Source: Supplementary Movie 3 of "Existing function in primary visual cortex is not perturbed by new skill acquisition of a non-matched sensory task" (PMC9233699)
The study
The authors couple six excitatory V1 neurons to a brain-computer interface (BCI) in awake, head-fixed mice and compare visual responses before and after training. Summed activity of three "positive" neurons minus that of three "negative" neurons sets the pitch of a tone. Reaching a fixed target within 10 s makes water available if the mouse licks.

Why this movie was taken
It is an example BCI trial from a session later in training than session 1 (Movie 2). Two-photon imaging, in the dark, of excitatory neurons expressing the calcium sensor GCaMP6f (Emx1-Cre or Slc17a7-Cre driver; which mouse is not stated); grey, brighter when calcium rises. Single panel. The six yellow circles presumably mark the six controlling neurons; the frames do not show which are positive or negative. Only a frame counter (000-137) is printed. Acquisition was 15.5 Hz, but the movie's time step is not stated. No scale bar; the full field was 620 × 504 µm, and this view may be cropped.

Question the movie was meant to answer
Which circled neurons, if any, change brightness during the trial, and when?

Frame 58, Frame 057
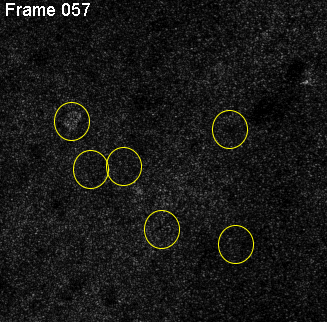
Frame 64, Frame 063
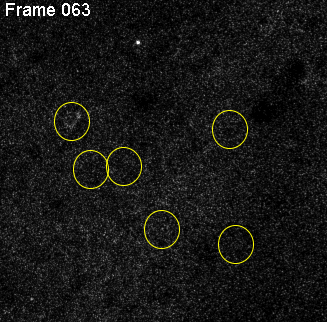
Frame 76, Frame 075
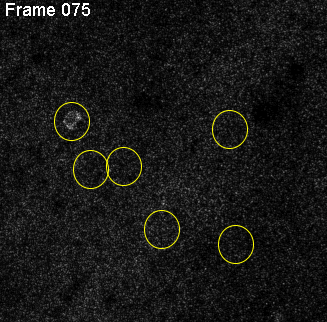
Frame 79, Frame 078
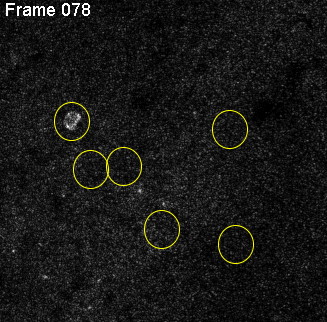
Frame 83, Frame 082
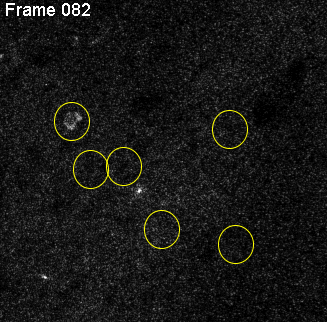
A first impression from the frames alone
A site below the pair is active in both burst periods of the upper-left controlling neuron. Frames show: a faint patch at clock 057-058 lies, as closely as I can judge from the close-ups, where the bright spot of 078-086 later appears. Both episodes overlap bursts of the upper-left cell, and the site is weak or absent at 062-063 and 074-075. The notes treated these as separate events. In the second episode the spot is brightest around 080-082, as the soma is already fading. Inference: it could be a dendrite or axon of that neuron, or a neighbour's process sharing its input. The later peak favours shared drive or a downstream process over a simple copy of the soma. Two coincidences could be chance.

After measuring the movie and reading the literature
Tiny spot flashes with a controlling nerve cell
In one trial a spot about 4 µm wide, 85 µm from the brain cell driving the interface, lit up during both of that cell's bursts, but its timing did not follow the cell's, two of 20 bright spots did this (about what chance gives), and it was not clearly repeated in three other movies.

What cannot be tested comes first: which neuron the spot belongs to, and what drives it. There is no z-stack, session-long trace, or lick and running record for this trial.

What is seen is solid. The upper-left circled cell, DP1 of mouse 3 (Supp Fig 6), has two bursts, and a spot 4-5 µm wide about 85 µm away lights up in both. The two episodes sit at the same place to within 0.1 pixel, reach z of about 6.6 and 22, and are separated by a return to baseline at clock 73-76. The correlation with DP1 is 0.78, circular-shift maximum 0.25. Drift is negligible.

It is less special than it looks. Of 20 strong foci in this movie, 2 are active in both bursts, where independence predicts 1.75. Two coincidences could indeed be chance, as the first reader warned.

Nor does the spot follow DP1. Its lag is -0.7 frame in episode 1 (interval includes zero) and +2.1 frames (1.8-2.5) in episode 2. DP1 doubles at clock 74-76 while the spot stays dark. Models of a process inheriting DP1's activity, with faster decay and a lag, overshoot that gap if linear (about 4 against -0.1); a supralinear version reduces the overshoot but leaves too little in episode 1.

Movies 1, 2 and 4 show the same field. In 4 of 6 DP1 bursts the spot stays within the random range; in 2 of 6 it is slightly above. Evidence against my reading: Movie 1's correlation, 0.22, is in the top 1.1% of random spots, and its largest burst carries a weak signal. Depth match is partial: 4, 1 and 3 of the 20 foci recur in Movies 2, 4 and 1, above chance. In Movie 2 the spot's one candidate event, near noise, falls when DP1 is silent.

Episode 2 follows target crossing at f76 and coincides with other foci switching on. This suggests shared drive for that episode only, and no such rise follows target in Movies 2 or 4.

The best reading is a process of another neuron, co-active by shared state or coincidence (about 70%, inference); DP1's own neurite stays possible (about 20%). The late second peak does argue against a simple copy of the soma; shared drive is not demonstrated. The paper does not mention the spot but already reports that most indirect neurons correlate with a DP neuron regardless of distance. Left as new is one subcellular-scale example, in one trial with two events.

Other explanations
1. Dendrite or axon of DP1 itself, about 20%. For: r=0.78, distance within arbor range (established knowledge), the Movie 1 signals above, and somatic events can attenuate into distal dendrites (PMC6974354, L5). Against: silence at 73-76, different lag in 2 of 2 episodes, no tested copy model fitting both, 4 of 6 other bursts without signal, no straight process visible (an out-of-plane route is not excluded). Depth mismatch weakens the cross-movie evidence, mainly for Movie 4.
2. Target-tone, reward, lick or movement input for episode 2 (a sub-case of the best explanation, about 15% on its own). For: Supp Fig 6c marks target at f76; the site half-rises at 78.3. Against: no comparable rise of foci after target in 2 of 2 other BCI movies (f64, f124); Supp Fig 13 reports 9 of 495 neurons with a change >0.1 dF/F0 to pitches, none significant, though passively and in somata; it does not explain episode 1. Licking and running untested.
3. Pure coincidence of an independent process (included in the best explanation): supported by 2 of 20 vs 1.75 expected; against it stands the r value, which is not independent of that selection.
4. Noise, motion, misregistration or bleed-through, under 2%: refuted by co-localisation within 0.1 px, z 6-22, ≤0.4 px drift and a separate time course.
5. Signal from the neighbouring circled cell DN2, under 5%: the spot is outside its circle and well below soma size; its trace was not separately compared.

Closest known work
Nearest: PMC9233699 (source; passages and figures opened). Same field, same DP1 cell; indirect-DP correlations are common and distance-independent. Left as new: only that a small process, not a soma, was co-active in one trial, with a time course that dissociates from DP1.
PMC6974354 (passages opened): V1 L5 soma-tuft coupling is high and asymmetric, about 40% of somatic events lost by the distal tuft. Same: a process can miss somatic events. Differs: identified L5 neurons; no anatomical link here.
PMC6821494 (passages opened): most dendritic transients in motor cortex coincide with global events; independent ones are rarer in L2/3 than in L5 tufts. It measures dendritic events without the soma, not the reverse, so it bears only indirectly on the 73-76 silence.
PMC8211867 (passages opened): dendritic/axonal ROIs in a macaque optical BCI; r thresholds of 0.6-0.8 used to flag ROIs likely from one neuron. By the lower threshold r=0.78 here would be flagged, a point for rival 1, but it rests on one short trial.
PMC9905016 (passages opened): sound-evoked V1 activity explained by small body movements; a lead for episode 2 only.
PMC10876015, PMC11066153 (search openings only, not opened).

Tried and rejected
Scaled copy of DP1 lagged 0-4 frames: best R2 0.69, always predicts signal at 73-76. Deconvolved DP1 with faster decay and linear or squared gain: best R2 0.83, but fails episode 1. Straight neurite between soma and site: none in a straight tube. Motion or duplicated frames: rejected. Misregistration: local r 0.72-0.85 at the site; best spot within 10 px has soma r 0.26-0.32. Repeatable post-target rise of foci: absent in Movies 2 and 4 (counts are crude and include noise peaks, e.g. a large count at 88-90, where mean intensity dips at 89-90 without a shift). Bright foci near the site in Movies 2 and 4 lie about 10 px away after registration. Not possible: session-long correlation, z-stack, stimulation. Movies 5 and 6 not opened (by their titles, behaviour).

